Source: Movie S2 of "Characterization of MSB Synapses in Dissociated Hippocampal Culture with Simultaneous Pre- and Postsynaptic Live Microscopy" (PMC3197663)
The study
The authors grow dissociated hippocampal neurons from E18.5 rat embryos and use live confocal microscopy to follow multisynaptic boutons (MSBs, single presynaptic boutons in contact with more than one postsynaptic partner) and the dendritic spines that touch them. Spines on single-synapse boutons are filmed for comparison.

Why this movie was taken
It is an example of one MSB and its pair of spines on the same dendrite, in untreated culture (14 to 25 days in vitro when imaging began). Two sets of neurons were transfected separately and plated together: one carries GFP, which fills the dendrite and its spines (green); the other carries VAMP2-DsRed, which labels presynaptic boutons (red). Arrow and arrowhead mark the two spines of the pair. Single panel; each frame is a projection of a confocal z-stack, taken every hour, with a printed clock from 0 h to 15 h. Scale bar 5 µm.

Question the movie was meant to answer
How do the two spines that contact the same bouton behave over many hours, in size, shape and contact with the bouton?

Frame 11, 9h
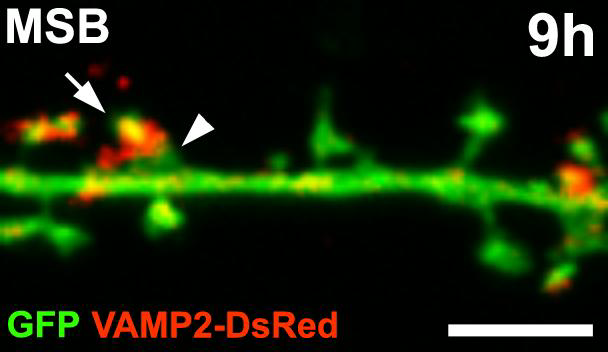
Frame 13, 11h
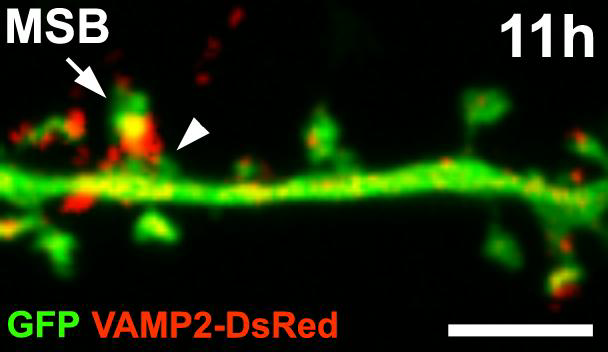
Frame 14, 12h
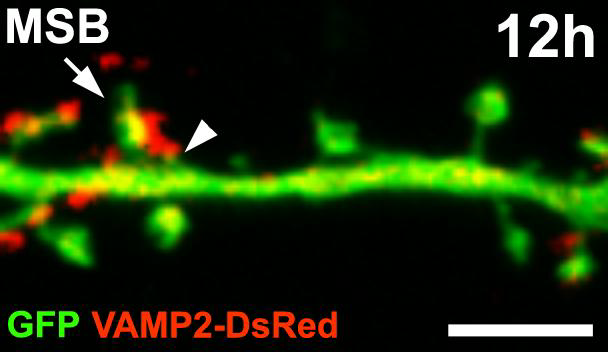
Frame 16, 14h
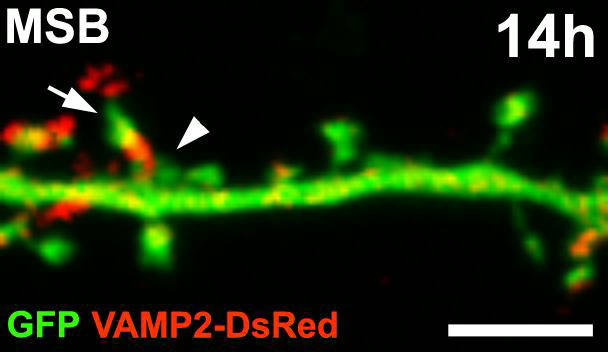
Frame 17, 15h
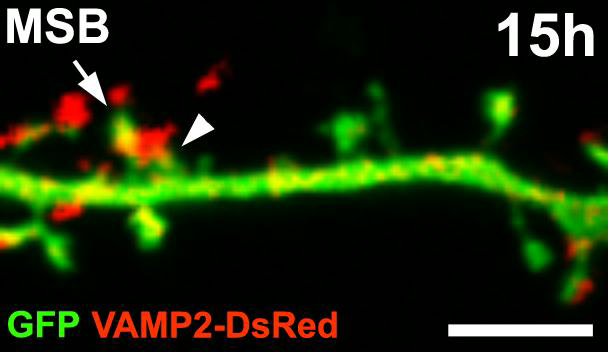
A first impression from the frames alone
One spine of the pair enlarges while its partner nearly lets go, on the same bouton. Frames: the pair starts with similar total GFP. From 9 to 11 h the arrow spine roughly doubles its GFP, while the arrowhead spine collapses and only partly regrows; its VAMP2 overlap almost vanishes at 10, 13 and 14 h. A milder opposite change occurs at 2 to 4 h. Established: spines on one bouton are exposed to closely related release and can be similar in size. Inference: a shared bouton does not equalise the two, and they may even compete for release sites, adhesion or local dendritic resources. The alternative is independent random fluctuation of two spines, which one pair cannot exclude. Tilt and GFP saturation in the arrow spine also weaken the measurement.

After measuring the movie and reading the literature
Twin spines on one bouton diverge, then reconverge
In one of one filmed pair, two dendritic spines touching the same nerve terminal start about equal, then one swells as the other shrinks at about 10 to 14 hours before the small one regrows; the authors already plot this pair and suggest competition, which this movie cannot prove.

Two spines of one dendrite sit on opposite flanks of one VAMP2-labelled bouton. Does one really grow while the other shrinks, and do they compete? The decisive tests, release-site or activity markers and many distance-matched pairs in 3D, cannot be run here, so the cause stays untested.

The change is real in the one pair filmed. Both heads carry similar GFP at 0 h. From 9 to 11 h the arrow spine rises 1.9-fold (1.7-fold after shaft normalisation) and adds a lobe; the arrowhead spine falls below half its 9 h value by 12 h. Its bouton overlap is smallest at 13 h, though it still touches in projection. By 15 h it has regrown. GFP brightens and the arrow spine saturates, but that cannot shrink its partner. My arrow series matches the authors' closely; my arrowhead series only moderately (rho 0.50), because the blurred shaft lies so near. A shared bouton therefore did not hold the two equal.

Whether they compete is undecided. Against coupling, hour-to-hour changes are uncorrelated, and sizes are unrelated over 0-8 h. Another spine on the dendrite falls as far, and some control pairs drift as fast in my coarse windows, including Movie S3's marked pair. For coupling, sizes anticorrelate over the whole film (rho -0.59), more than for any other circular shift. In values I read from the paper's plots, 3 of 4 shared-bouton pairs are anticorrelated in size against 0 of 4 single-bouton pairs, yet none of the four has significantly opposed hourly steps. Shared-bouton spines also lie closer together, so local dendritic resources are confounded with the bouton.

The finding is already published. Figure 6B plots this pair with the same peak at 11 h and rebound at 15 h, and the text suggests competition. The dominant spine was chosen afterwards, which pushes slopes upward when equal pairs drift, but in my simulations this rarely reaches the paper's four-pair mean. The quoted single-bouton mean and its plotted bar correspond to signed and absolute averages. The legend says the arrowhead spine retracts; pixels and plot show it returning.

The nearest other work is static: synapses on one CA1 bouton are more alike than neighbours, but on different dendrites, so it does not contradict this. Resource competition between stimulated neighbours is reported separately.

Verdict: observation confirmed, competition undecided, already reported. Left over is reversibility, in one event; of the paper's four pairs, two narrow at the end, one stays apart and one retracts fully.

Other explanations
1. Competition for the shared bouton, about 30%. For: 3 of 4 shared-bouton pairs against 0 of 4 controls have anticorrelated sizes; red overlap falls on the loser. Against: no step anticorrelation in 4 of 4; pair 6D has none in levels (0.09); this loser regrows at 15 h; no release-site or activity data.
2. Competition for local dendritic resources, not the bouton, about 12%. For: shared-bouton heads lie about 1 um apart against 2.5 um for control pairs in the CLEM set (Figure 3A), so distance is confounded; resource competition is reported for stimulated neighbours. Against: the spine below the shaft grows with the arrow spine (rho 0.50, p 0.05).
3. Projection, tilt, or neck/shaft mis-assignment, about 13%. For: the pair rotates, the arrowhead spine sinks towards the blurred shaft, and my arrowhead series agrees only moderately with the authors' (0.50). Against: the arrow's area and new lobe really appear; manual tracing gives the same episode.
4. Brightening/saturation as the cause: rejected; it cannot shrink one head and x1.7 remains after normalisation.

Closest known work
PMC3197663 (source, opened): same pair, same measurement, same competition reading. Only the step-correlation test and the note on reversal are added here.
PMC10695768 (opened, passages): CA1 stratum oriens electron microscopy; synapses within one MSB are more alike than neighbouring SSBs. Static, and on different dendrites/cells; it repeats the competition proposal as earlier work.
PMC11365941 (opened, passages): competition among stimulated neighbouring spines for dendritic resources over minutes; no shared bouton.
PMC10564986 (not opened, abstract opening): structural changes at unstimulated neighbours.

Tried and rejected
Brightening, saturation and repeated frames as full explanation: rejected. Hour-to-hour anticorrelation: not found in this pair or in the Figure 6 pairs. Independent fluctuation: NOT rejected, but weakened by levels in 3 of 4 against 0 of 4 pairs (values read by eye, though recomputed slopes match the printed ones to within 0.001; autocorrelated series make the p values optimistic). Simulated independent spines with the winner picked afterwards: equal-start random walks give mean slope 0.017-0.024, P(single >0.044) 0.09-0.26, P(mean of four >=0.0415) 0.005-0.11; mean-reverting cases make the group result rarer still. Selection alone therefore probably does not explain the paper's group result.

